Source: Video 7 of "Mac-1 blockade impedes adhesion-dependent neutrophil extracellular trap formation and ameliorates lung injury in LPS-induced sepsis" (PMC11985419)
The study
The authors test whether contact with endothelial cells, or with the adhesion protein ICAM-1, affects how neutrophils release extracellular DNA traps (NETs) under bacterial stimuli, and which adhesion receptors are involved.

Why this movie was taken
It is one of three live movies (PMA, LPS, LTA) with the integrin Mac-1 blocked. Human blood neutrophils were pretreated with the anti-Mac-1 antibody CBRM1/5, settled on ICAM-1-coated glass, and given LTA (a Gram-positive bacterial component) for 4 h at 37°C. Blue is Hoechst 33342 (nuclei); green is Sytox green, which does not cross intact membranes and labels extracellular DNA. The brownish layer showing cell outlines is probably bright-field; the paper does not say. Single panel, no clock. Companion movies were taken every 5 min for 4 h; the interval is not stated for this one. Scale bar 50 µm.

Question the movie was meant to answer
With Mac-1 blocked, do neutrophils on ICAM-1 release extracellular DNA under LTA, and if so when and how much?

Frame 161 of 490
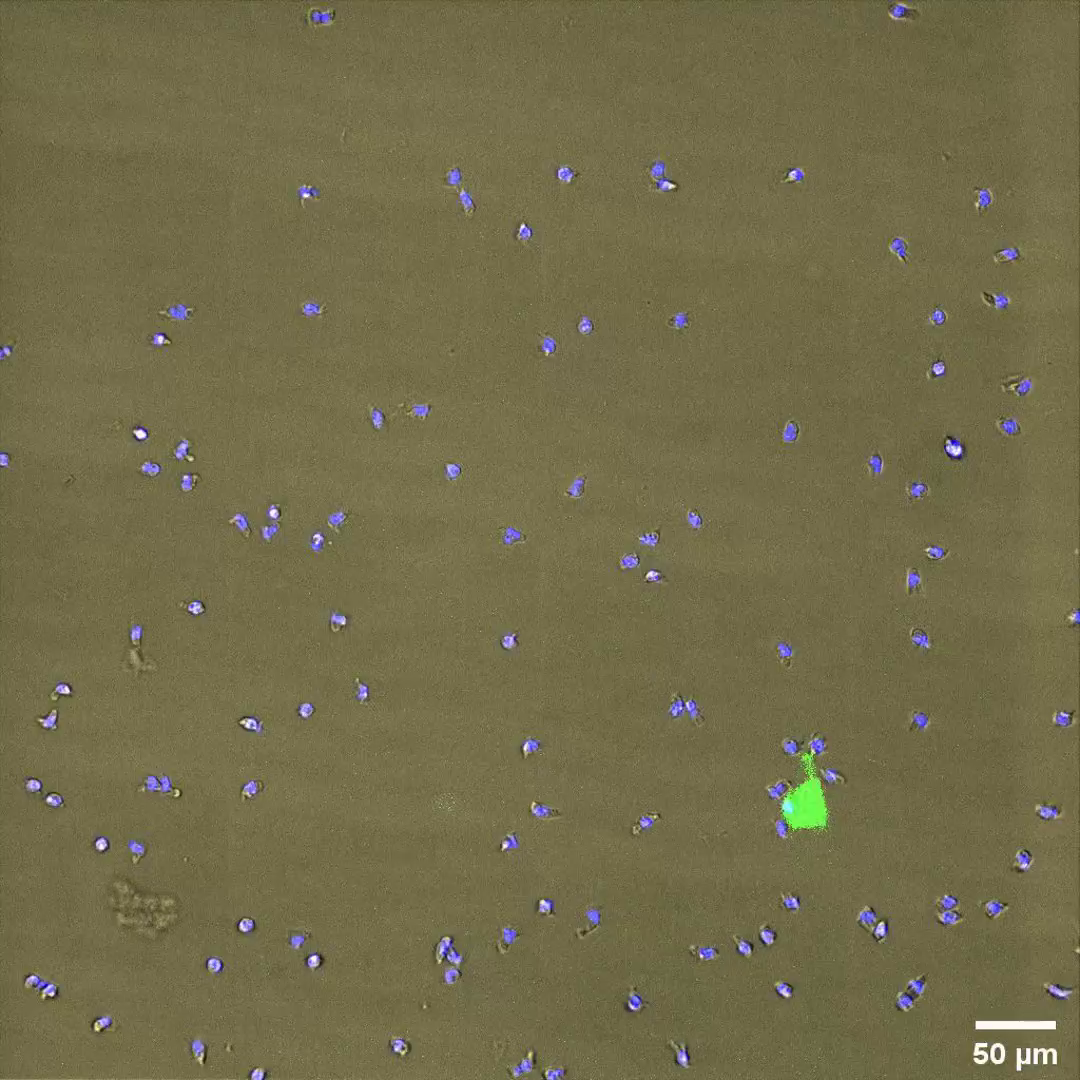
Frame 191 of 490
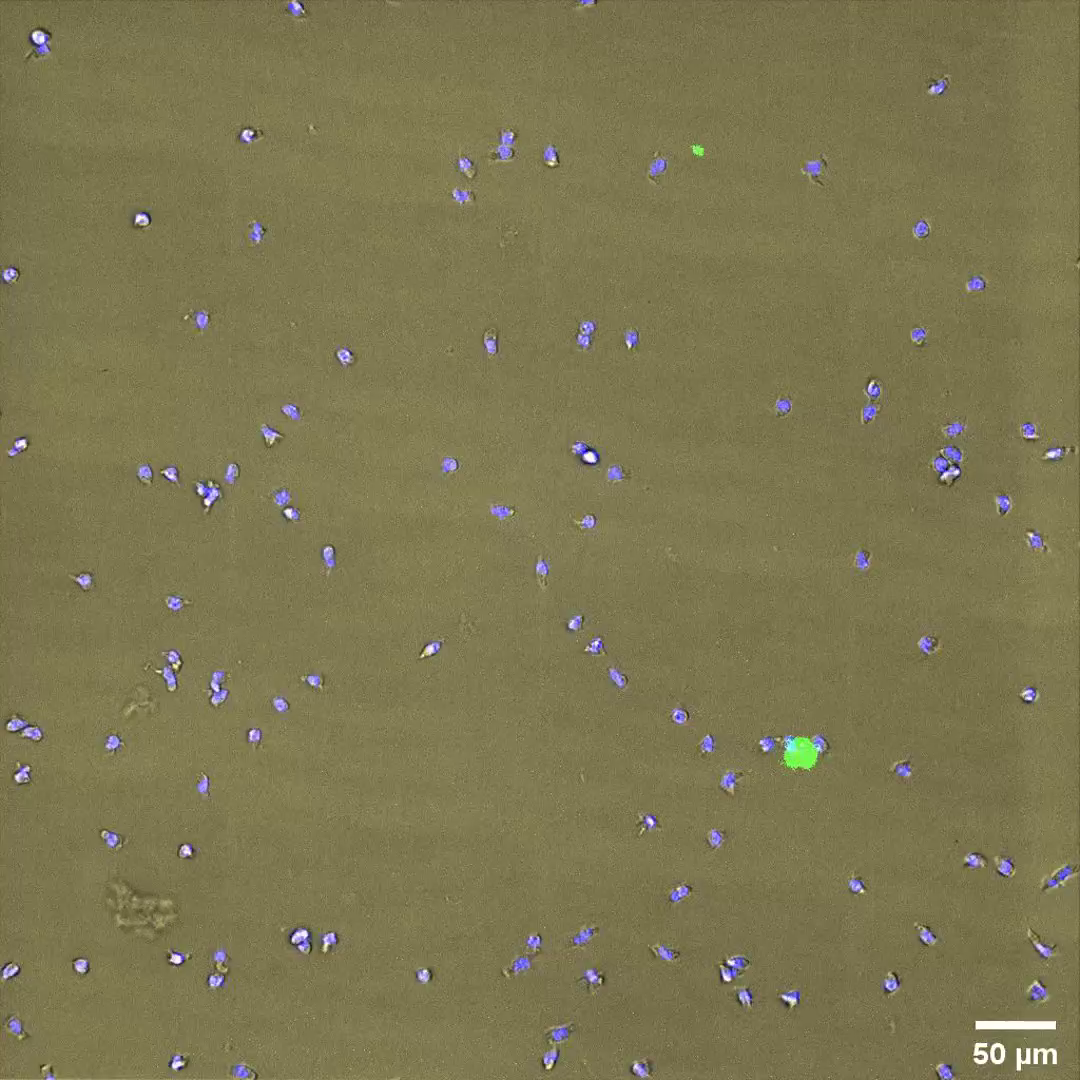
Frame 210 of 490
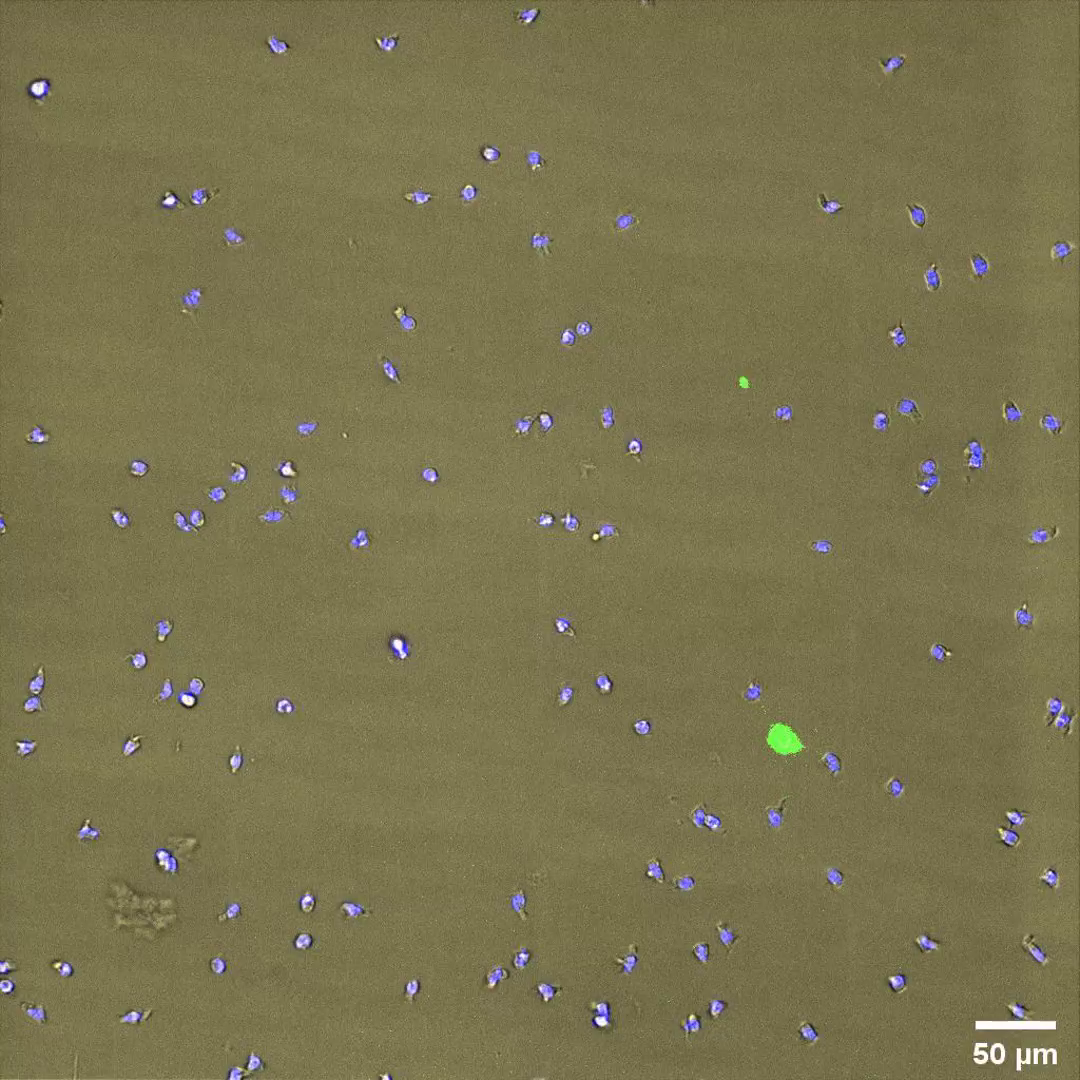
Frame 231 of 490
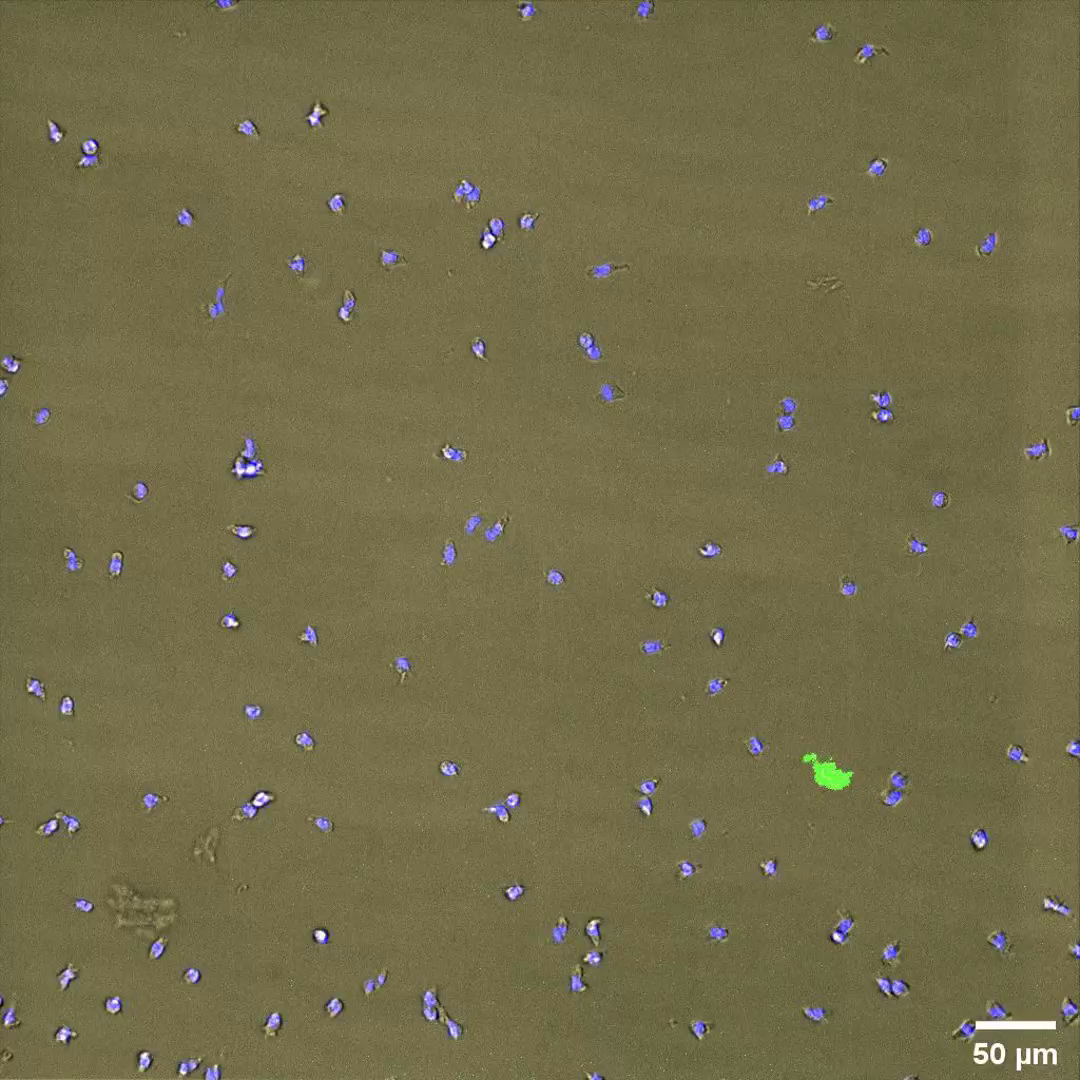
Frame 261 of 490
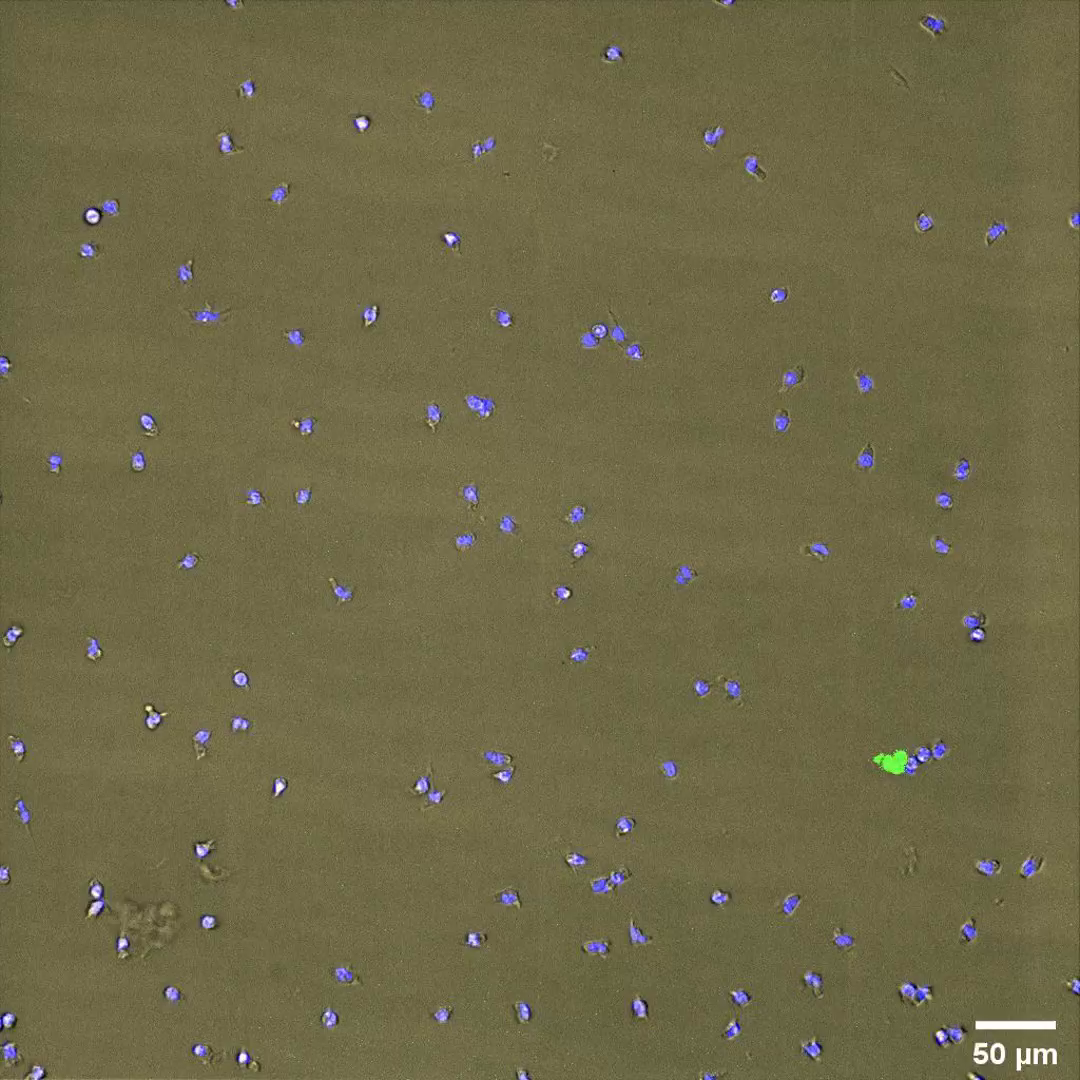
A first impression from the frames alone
The extracellular DNA mass is whittled down while neutrophils handle it, without triggering visible NETs. Seen: the body is about 40 µm across when it arrives, forms a strand (154-168), sheds fragments (182, 281, 371), and ends near 10 µm. Its area falls from about 1,050 to 70 µm² by earlier measurement, with a sharp fall between frames 161 and 200, when several cells touch it. Shed pieces disappear and the touching neutrophils keep compact, Sytox-negative nuclei. Inference: mechanical tearing plus uptake or nuclease digestion, meaning live clearance of extracellular DNA. Compaction, loss out of focus and dye bleaching could give a smaller saturated area.

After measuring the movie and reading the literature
Green DNA-dye clump shrinks among crawling neutrophils
In one movie, one large clump stained by a DNA dye shrank to about a twelfth of its peak visible area over three hours while neutrophils stayed beside it and probably tugged it along, but whether they removed the lost material was not tested.

What decides the question is missing. Green is saturated, there are no stacks, no inhibitor was used, and no comparable untouched mass appears in the movies opened. The one causal test possible, contact against loss in each interval, gave no significant relation (rho 0.18, p 0.28; absolute loss rho 0.30, p 0.07). The claim that neutrophils cleared this DNA is therefore untested, and this is one body in one movie.

The observation itself is sound. A large Sytox-positive body enters from the top edge, moves 382 µm by the next image and settles among neutrophils. Over about three hours its visible area falls from 1,171 to 93 µm², with more than half lost over frames 166-196. It forms a strand towards cells, becomes notched, and small pieces appear beside it. Its core stays saturated and its edge stays sharp, and 31 of 32 green objects in Videos 1, 3 and 4 keep their area, so bleaching is unlikely.

Neutrophils are beside it in 32 of 40 images, against 16% expected by chance, and in 23 of 24 images from frame 256. Over 33 intervals it moves towards adjacent cells, and cells are still on the leading side afterwards (mean cosines 0.53 and 0.45). This suggests pulling. The steps are serial and the cells were not tracked individually, so I hold traction at about 70%.

Several results go against a clearing role. Area sometimes rises. No green is seen inside neighbouring cells beyond halo. Of 18 mostly touched objects in other movies, 16 did not shrink, though most are compact dead cells. One PMA NET in Video 5 lost as large a share of its area, while dimming. Drifting particles show that pieces could leave between images. Soluble nuclease, compaction and drift remain open. Even the body's identity is uncertain: its Hoechst signal (+9) is below that of 10 comparison objects (+22 to +38), including PMA NETs.

In the text read, Figs 2 and 3 and the supplement legends, the paper reports endpoint reduction only; the image of Fig S5 was not viewed. The nearest paper opened, PMC11696981, proves that neutrophils take up necrotic debris, with CD11b needed in thermal liver injury. What is left is one filmed case of handling, and probable dragging, with Mac-1 antibody present. Unsaturated stacks, several masses with and without cells, actin and nuclease inhibition, and matched unblocked movies would decide it.

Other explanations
1. Bleaching or display cut-off, about 5%. Against: saturated core, unchanged edge; 31 of 32 objects in Videos 1, 3 and 4 keep area.

2. Spreading and fading, as in PMA NETs, about 10%. For: one PMA NET lost 90% of area. Against: in 9 of 9 shrinking PMA tracks the core dimmed (for example 92 to 51); this body did not, within the limits of saturation.

3. Soluble nuclease or enzymes in the aggregate, without cells, about 25% as main cause. For: approximate half-time of 52 min, no contact-loss relation. Against: strand, notches, uneven loss. No serum is named in the live-movie method; nuclease was not tested.

4. Compaction, folding or tilt without DNA loss, about 20% as main cause. For: saturated signal forbids mass balance, area sometimes rises, cells probably pull. Against: pieces appear to leave.

5. Pieces drifting away between images, or sinking out of focus, about 20% as main cause. For: a small green particle moved about 150 µm per 5 min, pieces vanish within one image. Against: no large departing piece was caught.

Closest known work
PMC11696981 (opened) is nearest: human and mouse neutrophils phagocytose necrotic debris; Sytox Green-positive DNA lies inside CD11b+ leukocytes in mouse liver; after thermal injury neutrophil clearance falls without CD11b. Same: neutrophils and Sytox-positive extracellular DNA. Differs: uptake proved there, not here; opsonised necrotic debris there, a free aggregate under CBRM1/5 here. Left as new, if real: one film of neutrophils holding and probably dragging a large free mass with Mac-1 antibody present.

PMC10002918 (opened): review, NET clearance by DNases and macrophages or dendritic cells. PMC9702877 (opened): NET DNA degradation in serum; NE/MPO increase genomic DNA degradation in serum; supports a rival without cells. PMC6962235 (opened, a check, only reference-list passages returned): title and abstract on phagocytosis of necrotic debris by macrophages and neutrophils. Not opened, abstracts only: PMC7977263 (synovial macrophages engulf NETs); PMC9959986 (time-lapse nuclease degradation of DNA-histone meshes).

Eight searches found no film of neutrophils dragging a free DNA mass; titles and abstracts of open papers only.

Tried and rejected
Contact predicts loss: not supported. DNA inside neighbours: no rise beyond halo, insensitive test. Bleaching: rejected as main cause. Stage drift by phase correlation: failed; by eye the debris stays near its place. Repeat elsewhere: 0 of 5.

Hoechst content: body +9 above background; 10 correctly matched comparison objects in other movies +22 to +38, including three PMA NETs at +22 to +33; a drifting mass in Video 4, seen in one sampled image, +2; a second small object in this movie +11 and +6. Two Video 6 readings matched the wrong object and are dropped. Because PMA NETs keep Hoechst signal, low Hoechst speaks against a simple NET identity, unless the DNA is dilute or display scaling differs. That the body is DNA rests on Sytox alone. My first report called it a loose DNA aggregate too readily, called the traction result simply active pulling, and described Video 5 NETs as untouched without scoring contact; all three are narrowed here.

